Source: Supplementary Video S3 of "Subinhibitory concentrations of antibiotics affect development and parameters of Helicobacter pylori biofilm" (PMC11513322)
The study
The authors expose clinical, multidrug-resistant H. pylori strains to low doses of clarithromycin, metronidazole or levofloxacin and examine how the bacteria aggregate and form biofilm.

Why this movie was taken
It is one of four movies of strain 2CML (untreated control and one per antibiotic). Here the bacteria are in metronidazole at one quarter of the minimal inhibitory concentration. A dense suspension (10^9 CFU/mL in BHI broth + 5% fetal calf serum) was placed in a 12-well plate at 37°C in microaerophilic conditions and viewed with an inverted fluorescence microscope. Green is CellTrace CFSE, a non-toxic dye that labels the bacteria, loaded for 10 min beforehand. Single panel; one image per minute for 1 h. No scale bar or clock is visible in the frames seen.

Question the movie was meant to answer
How do the distribution and grouping of the bacteria, and the area of the field they cover, behave over one hour in this drug?

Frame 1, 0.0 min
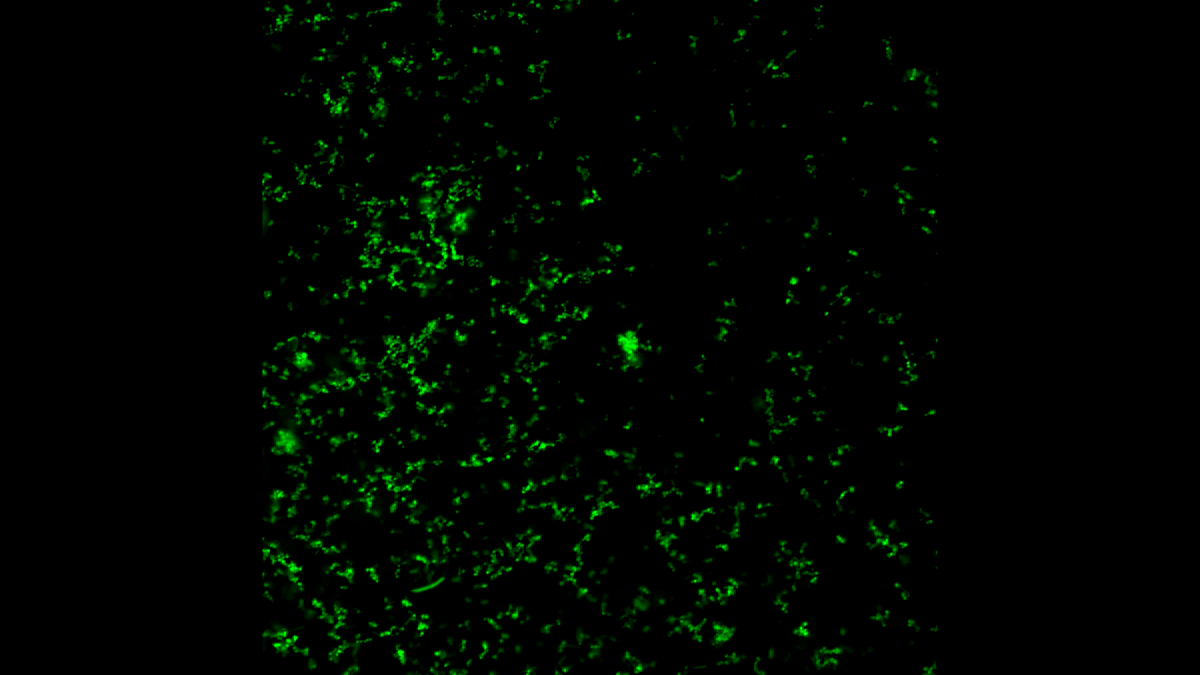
Helicobacter pylori, a flagellated, spiral stomach bacterium, can live as single swimmers or stick together and to surfaces, the first step toward biofilm. In strain G27, clumping in liquid needs the outer-membrane adhesins AlpA and AlpB but not flagella or DNA (PMC13393416); membrane vesicles and extracellular DNA belong to the biofilm matrix, although DNase alone did not reduce it in earlier work (PMC4679919). Metronidazole enters as a prodrug; bacterial nitroreductases such as RdxA activate it into DNA-damaging products, and resistant strains often carry defective RdxA. A quarter of the inhibitory dose should therefore stress the cells more than kill them, and the experiment asks whether they then gather, spread or stay put. CFSE, trapped when esterases cleave it and it binds proteins, reports where labelled cells are, not whether they are still alive. Because H. pylori usually takes hours to divide, changes within this hour should mostly reflect movement, settling and adhesion.

The population is already partly aggregated: many cells sit in short chains and small branched clusters, with some singles between them. A few compact clumps are brighter and blurred, so they probably rise several cells above the focal plane. Cover is patchy, denser on one side, probably from uneven settling. One long, curved filament could be an elongated cell or a fibre. This starting grouping cannot be credited to metronidazole, since clumps may predate exposure.

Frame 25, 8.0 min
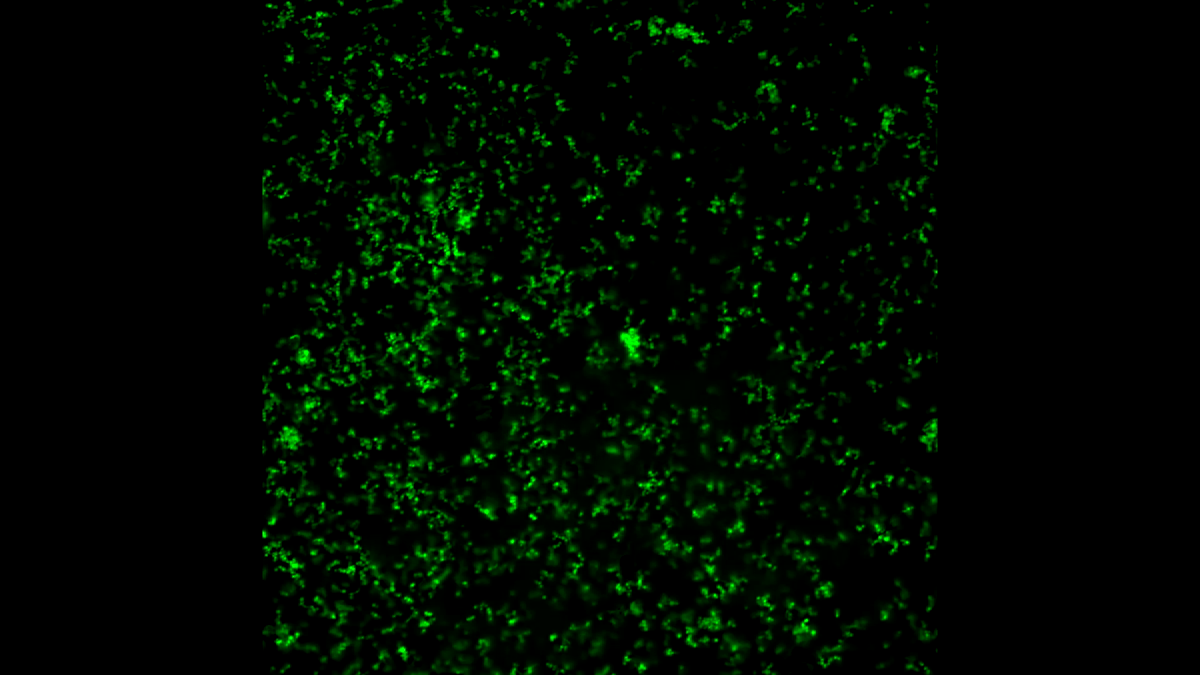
Bacteria are accumulating on the well bottom, mostly as singles and small clusters that land in the gaps between groups already there. Cover rises across the field in eight minutes, from about 8% to 14%, with almost all of the gain after the second minute. That is far too quick for division, so the cells must be coming from the suspension above, probably by settling, perhaps helped by swimming. Blurred cells and haze around 4 min fit bacteria still above the focal plane, although a slight focus shift could add to this.

The clumps present at the start hold their positions and barely grow, so they appear anchored, and recruitment to them is not yet the main process. New clumps instead arrive ready-made: at the upper edge one comes in at about 2 min and a longer, branched one lands beside it at 6 min, together forming a lasting clump. Between two branched clusters, newly arrived cells form a bridge by 4 min, though it is less distinct by 8 min; whether adhesins join them or they merely lie together is unclear. The long filament changes angle and blurs from about 4 min but is still a faint streak at 8 min, so it has probably tilted or lifted slightly rather than left. None of this yet separates a metronidazole response from ordinary settling.

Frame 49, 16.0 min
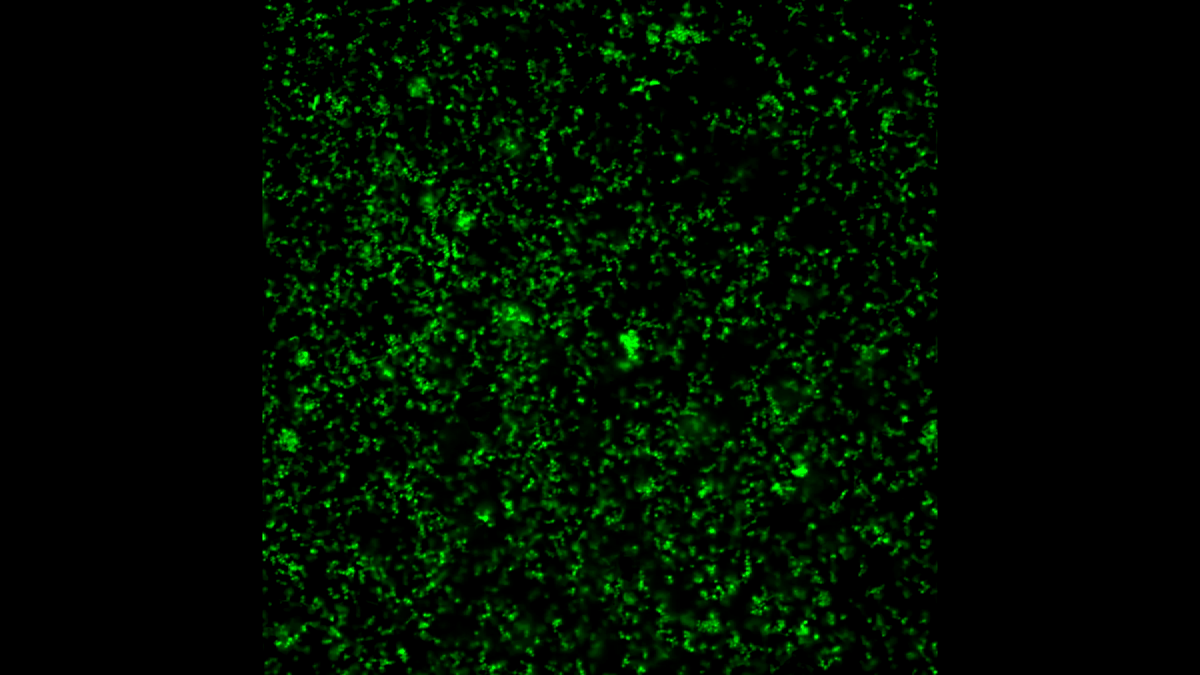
The suspension keeps delivering bacteria to the well bottom, now including more ready-made aggregates. Singles and short chains fill most of the sparser side, especially after about 11 min, so cover rises and evens out, although some gaps persist. Several clumps first appear as diffuse haze around 13 min and become compact within a minute or two. This supports settling from above the focal plane: cells gathering along the surface would instead be seen converging on these spots.

The central clump gains a blurred lobe by 12 min that sharpens by 16 min and stays beside it. It has probably caught a descending aggregate, but whether adhesins or matrix hold the two together cannot be seen. The older large clumps remain in place, consistent with anchoring. Fresh haze at 16 min suggests that more aggregates are arriving. Metronidazole could have promoted clumping in suspension, but the same arrivals would occur if the clumps predated it.

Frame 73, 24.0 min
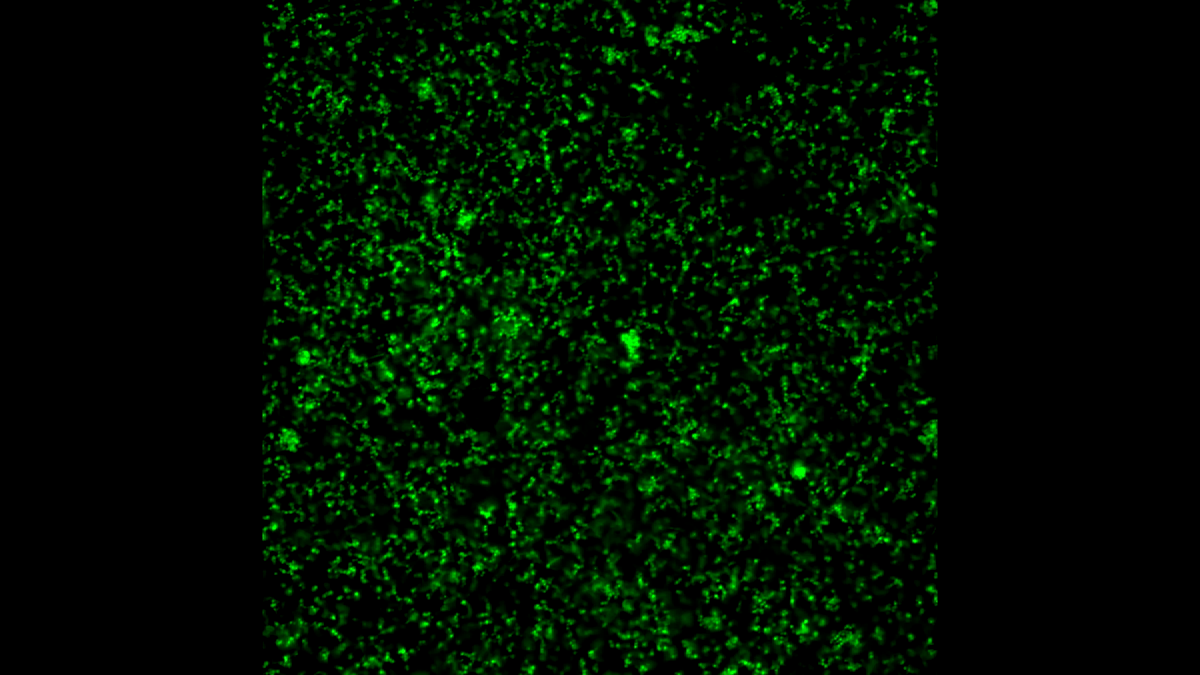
The bacteria are still settling, but the single cells and short chains hold the surface only loosely, whereas the large clumps are firmly anchored. Well under half of the bright cells seen at 16 min are still in place at 24 min, and from one minute to the next only about half to two thirds stay put, while nine in ten points in the central clump do. Jostling by settling neighbours, Brownian drift, swimming or detachment and relanding could all cause this; one image a minute cannot tell them apart. Cover rises only modestly, with a brief dimming near 18–19 min that is probably focus, so delivery may be slowing or departures may be offsetting some arrivals.

The haze seen below and beside the central clump at 16 min resolves within a few minutes into open groups of separate cells. Toward the lower edge, another diffuse patch at about 21–23 min becomes a distinct cluster by 24 min. The central clump keeps its lobe, which supports lasting attachment. The broad clump on its denser side becomes wider and more granular, probably by flattening as it settles. One small bright clump does the opposite: it draws together from an elongated body into a compact ball by about 19 min and then stays stable, which suggests stronger cohesion. A few gaps stay nearly empty, so local surface conditions may hinder landing or adhesion there. No clump disperses, and nothing yet shows a specific metronidazole effect.

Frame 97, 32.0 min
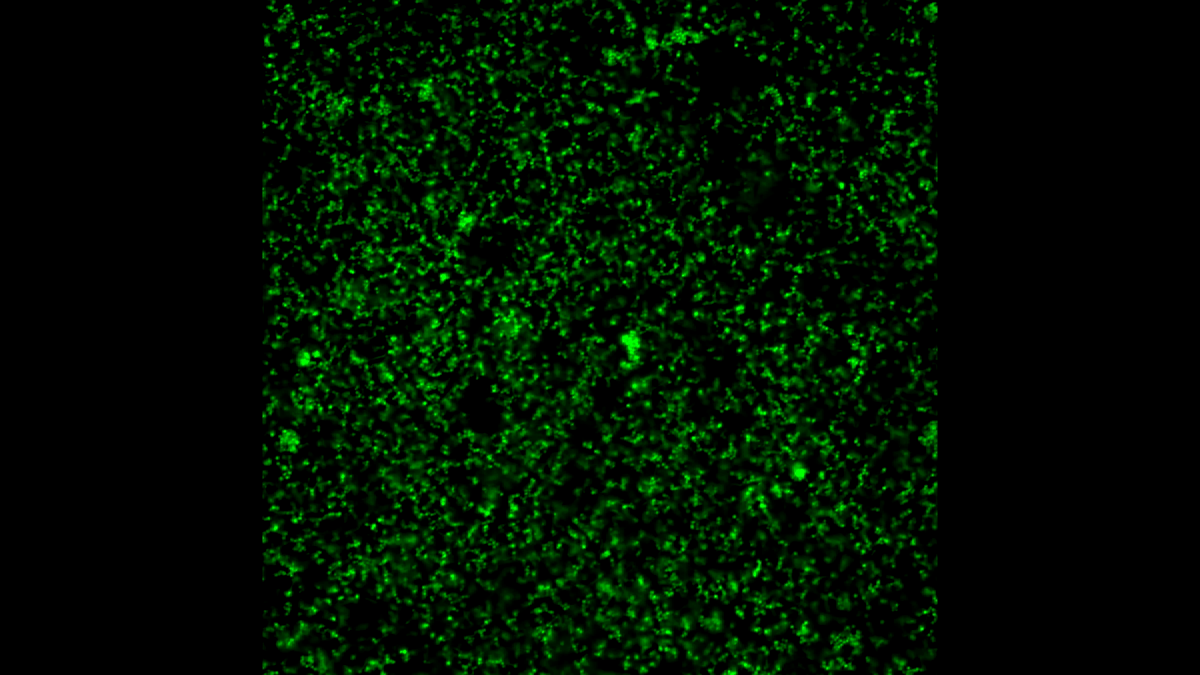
Bacteria are still settling and packing the spaces between existing groups, so the layer becomes a more continuous mesh of short chains and small clusters while the large clumps stay anchored. Cover dips slightly near 26–27 min, possibly from focus, then rises modestly by 32 min, consistent with slower delivery. Single cells also begin to hold better, with about seven in ten now in place from one minute to the next.

A blurred aggregate appears just below the central clump at 28 min and spreads into a loose group without clearly fusing with it. Near the small round clump, haze at about 25 min resolves into a branched group by 28–29 min. The clump toward the left edge gains a few close neighbours. These look like landings beside clumps, not cells travelling across the surface to join them.

Several gaps stand out more sharply because their neighbours fill in; their cores were almost bare from the first minute, so bacteria did not vacate them. In the gap beside the left-central clump, single cells keep appearing but nearly all are in a different place a minute later, while most cells in a nearby patch stay put. This favours a spot where cells reach the surface but cannot hold. Without the untreated control, neither the packing nor the gaps can be assigned to metronidazole.

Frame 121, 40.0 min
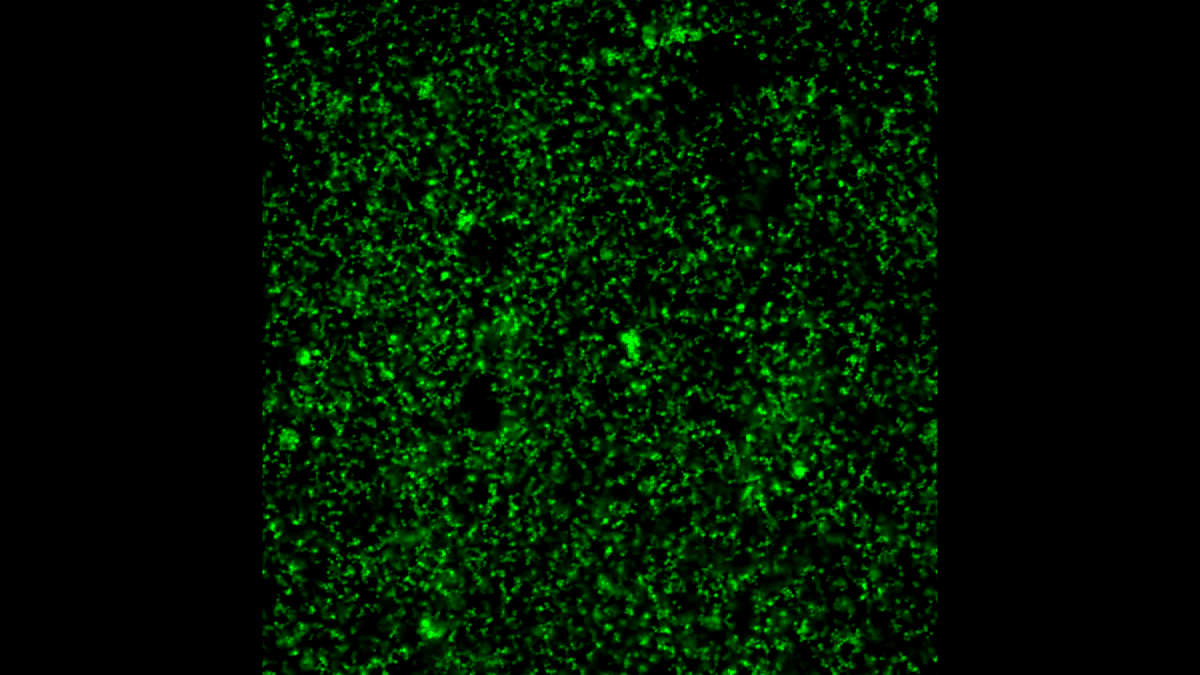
The bacteria keep adding to the layer and grip it more firmly. Cover climbs again, from about 27% to 32% with a brief high near 36 min, yet the number of sharply focused cells rises by only about 6%, so the lowest layer is filling up and part of the gain is blurred cells lying above it. Roughly three quarters of cells now stay in place from one minute to the next, and about half over the whole eight minutes, so attachment is strengthening but not yet complete.

The suspension still delivers aggregates. The clearest lands near the lower edge on the denser side, where haze at about 37 min condenses by 38–39 min into a bright, compact clump that remains at 40 min. No surrounding cells stream toward it, so it was probably assembled before landing. A looser one appears beside the central clump at about 33–36 min and thins into separate cells. A broader haze appears above the small round clump only at 40 min, probably a looser aggregate still coming down.

The central and small round clumps stay anchored without obvious growth. The broad clump left of centre looks more open by 40 min, which could mean spreading, slight loosening or overlying cells, but not clear dispersal. The gap below that clump stays empty and gains a smoother edge as cells pack around it, which favours a local obstacle or poorly adhesive patch. Continued attachment shows no obvious loss of adhesion in metronidazole, but CFSE cannot show whether these cells are stressed.

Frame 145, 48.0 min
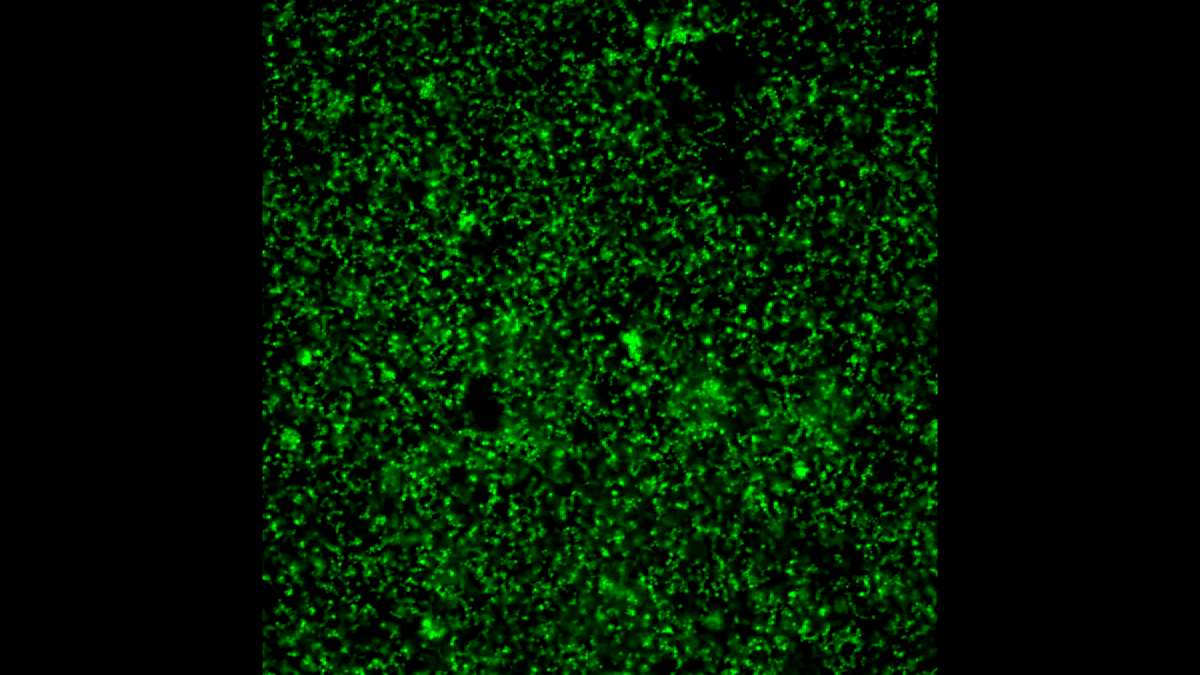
Loose aggregates are reaching the settled layer faster than before: cover climbs from about 32% to 40%, while sharply focused cells increase only slightly, so much of the new signal comes from bacteria stacked on earlier arrivals. The haze above the small round clump strengthens until about 44 min, then partly resolves into a branched, granular group. Another granular patch builds up just below the gap under the broad clump from about 41 min. A larger aggregate lands between the small round clump and the central one, from faint haze at about 45–47 min to a broad, bright patch at 48 min. Nearby cells do not converge on it, so it was probably assembled before landing. More haze spreads over the lower half at 48 min while the anchored clumps stay sharp, which favours cells above the layer over a focus change.

The gap beside the left-central clump narrows from its edges, but its core is still only about a tenth covered, far less than its surroundings. Single cells inside it stay put more often than before, so that surface can be colonised, only slowly. The gap below the broad clump persists, still fitting a local obstacle or poor adhesion. Across the field about four in five cells now stay put from one minute to the next. Whether metronidazole promotes this stacking or firmer hold remains unresolved.

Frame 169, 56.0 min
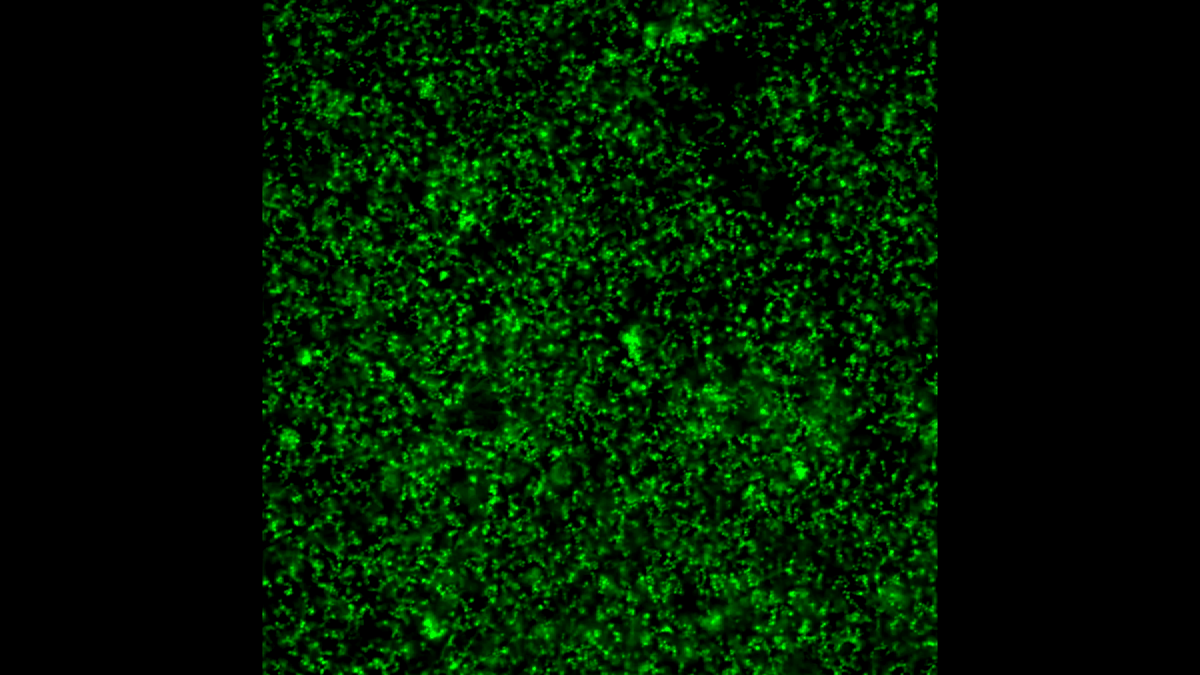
The bacteria are now building on an already crowded layer, with loose aggregates settling over and between earlier arrivals. The aggregate that landed between the central and small round clumps at 48 min opens within two or three minutes into a granular group of separate cells, which stays in place. This suggests a loosely held aggregate that flattened on contact rather than dispersed. Another loose aggregate settles just above the left-central clump at about 51–52 min and remains there. A blurred patch below the central clump appears at about 50 min, looks rounded by 53 min and is still unresolved at 56 min, so it probably rests on other cells above the focal plane.

The gap beside the left-central clump continues to close, although its core is still sparser than the surrounding layer. The gap below the broad clump narrows and takes on faint streaks and haze from about 49 min, but its core stays dark, with almost no sharp cells. Cells overlying an obstacle, or light from neighbours, could give this faint signal, so an obstacle or poor adhesion remains possible. The larger gaps near the uppermost clump also persist. The older clumps stay anchored, so delivery from suspension still dominates, with no visible dispersal; a metronidazole effect remains unproven.

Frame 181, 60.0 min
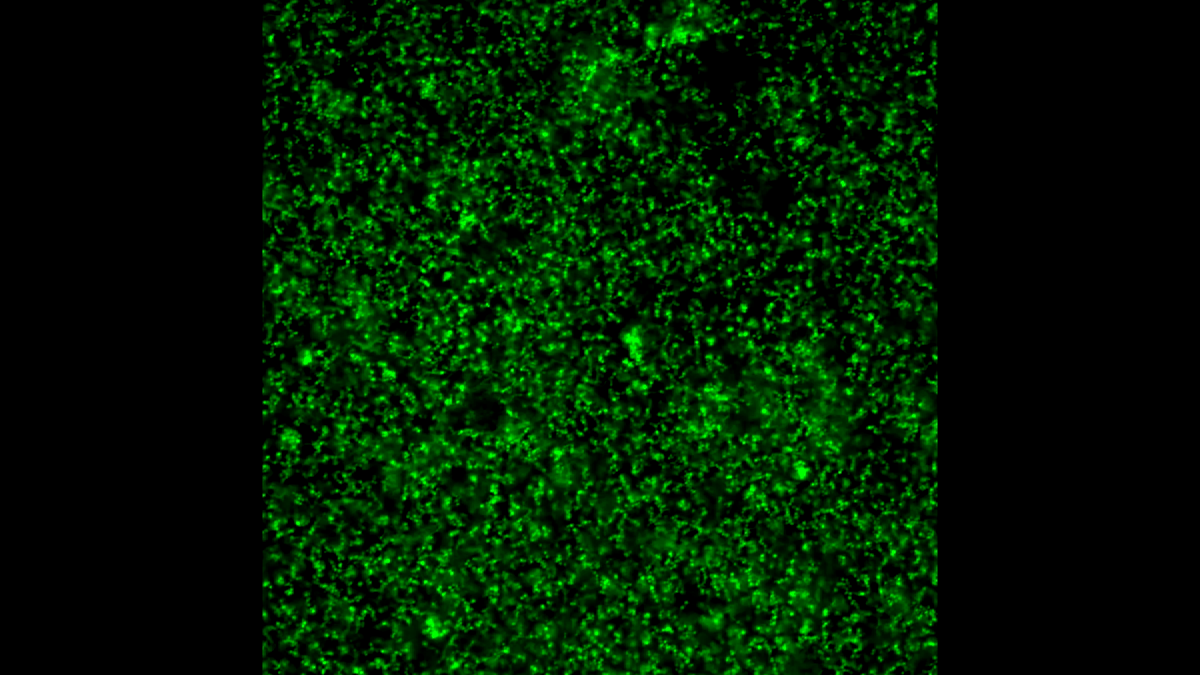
The bacteria end the hour still layering from above. A broad, loose aggregate comes down beside the uppermost clump, on the side away from its large gap: faint at about 57 min, it brightens by 58 min and shows separate cells within haze by 60 min. Neighbouring cells do not converge on it, so it was probably assembled in suspension. The rounded patch below the central clump becomes more granular, fitting an aggregate loosening onto cells beneath, and a looser haze thickens toward the left edge. The gap beside the left-central clump is now about a quarter covered at its core, while the one below the broad clump stays dark.

Over the hour, cover rose from about 8% to 47% and evened out mainly through delivery from suspension, and it was still rising at the end. The central clump kept its place and roughly its area from start to finish, and none of the older clumps dispersed. Single cells, at first loosely held, became steadily more fixed: minute to minute, about half stayed put at 8–16 min and more than four in five in the last ten minutes. Maturing adhesion and simple crowding could both cause this. The strain therefore keeps settling and attaching in sub-inhibitory metronidazole. Whether the drug promotes clumping needs the untreated control, and durable biofilm would need evidence of matrix.

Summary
*Helicobacter pylori* from a dense suspension built up a layered, partly clustered population on the well bottom. At 0 min, CFSE-labelled cells already formed chains, small branched clusters and a few compact clumps, with patchy cover of about 8%. Singles and small groups then arrived from above and filled the sparse side, bringing cover to about 21% by 16 min, far faster than this slow-growing species could divide. Blurred haze repeatedly resolved into clusters, as expected of aggregates descending into focus. Cover rose more slowly to 27% at 32 min, then faster again to 47% at 60 min, without a plateau. Sharply focused cells nearly levelled off after about 40 min, so the late gain came largely from loose aggregates landing over earlier cells, notably at 48, 51–52 and 57–60 min.

The central and other older clumps stayed in place without clear growth. Single cells were far less fixed: about half stayed put from minute to minute at 8–16 min, rising to more than four in five in the last ten minutes. Attachment therefore tightened over the hour, through maturing adhesion, crowding or both. In strain G27, clumping needs the adhesins AlpA and AlpB, not motility (PMC13393416); none of these was tested here. Swimming may have aided delivery, though one image per minute cannot follow it.

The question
The movie answers the descriptive question clearly, but the drug question only partly. In what is probably quarter-MIC metronidazole, the bacteria went from patchy to nearly even cover (0 to 16 min), packed more slowly (16 to 32 min), then layered (32 to 60 min). Grouping increased mainly because aggregates landed and cells filled spaces, not because cells converged on existing clumps. The study's other three movies carry no treatment label, so the control cannot be named with certainty; by file order it would be the first. All four, including that one, rise to about 36–47% cover, receive loose late aggregates, leave bare gaps and hold cells more firmly with time. The probable control starts denser (21%) and ends much the same (45%), so the main course here cannot be credited to metronidazole; differences in rate or clump size would need matched starts and replicates. Out-of-focus cells make late area measurements uncertain, and CFSE shows neither viability nor matrix.

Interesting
1. Broad, loose aggregates land late (48 to 60 min). They may have assembled in suspension during the hour, started high in the well, or be loose enough to sink slowly; small G27 aggregates may not sediment much differently from single cells (PMC13393416). Late arrival is clear; assembly is a guess. Imaging the suspension in depth, with and without drug, would test it.

2. Compact clumps hold their shape, and one draws into a tighter ball at 14–19 min, whereas loose aggregates open out after landing, as at 48–56 min. Cohesion may differ. Confidence is moderate, since flattening and coming into focus look alike. Gentle flow, and strains lacking AlpA or AlpB, could separate them; DNase alone may not, since it did not prevent G27 clumping (PMC13393416).

3. Some places were almost bare from the start and stayed so, beside the uppermost clump and below the broad clump. Beside the left-central clump, single cells kept appearing and moving without holding, and the gap closed only partly, to about a quarter covered at 60 min. That one suggests poor adhesion; the others could be obstacles. Brightfield imaging, uniformly coated wells and faster tracking would help.

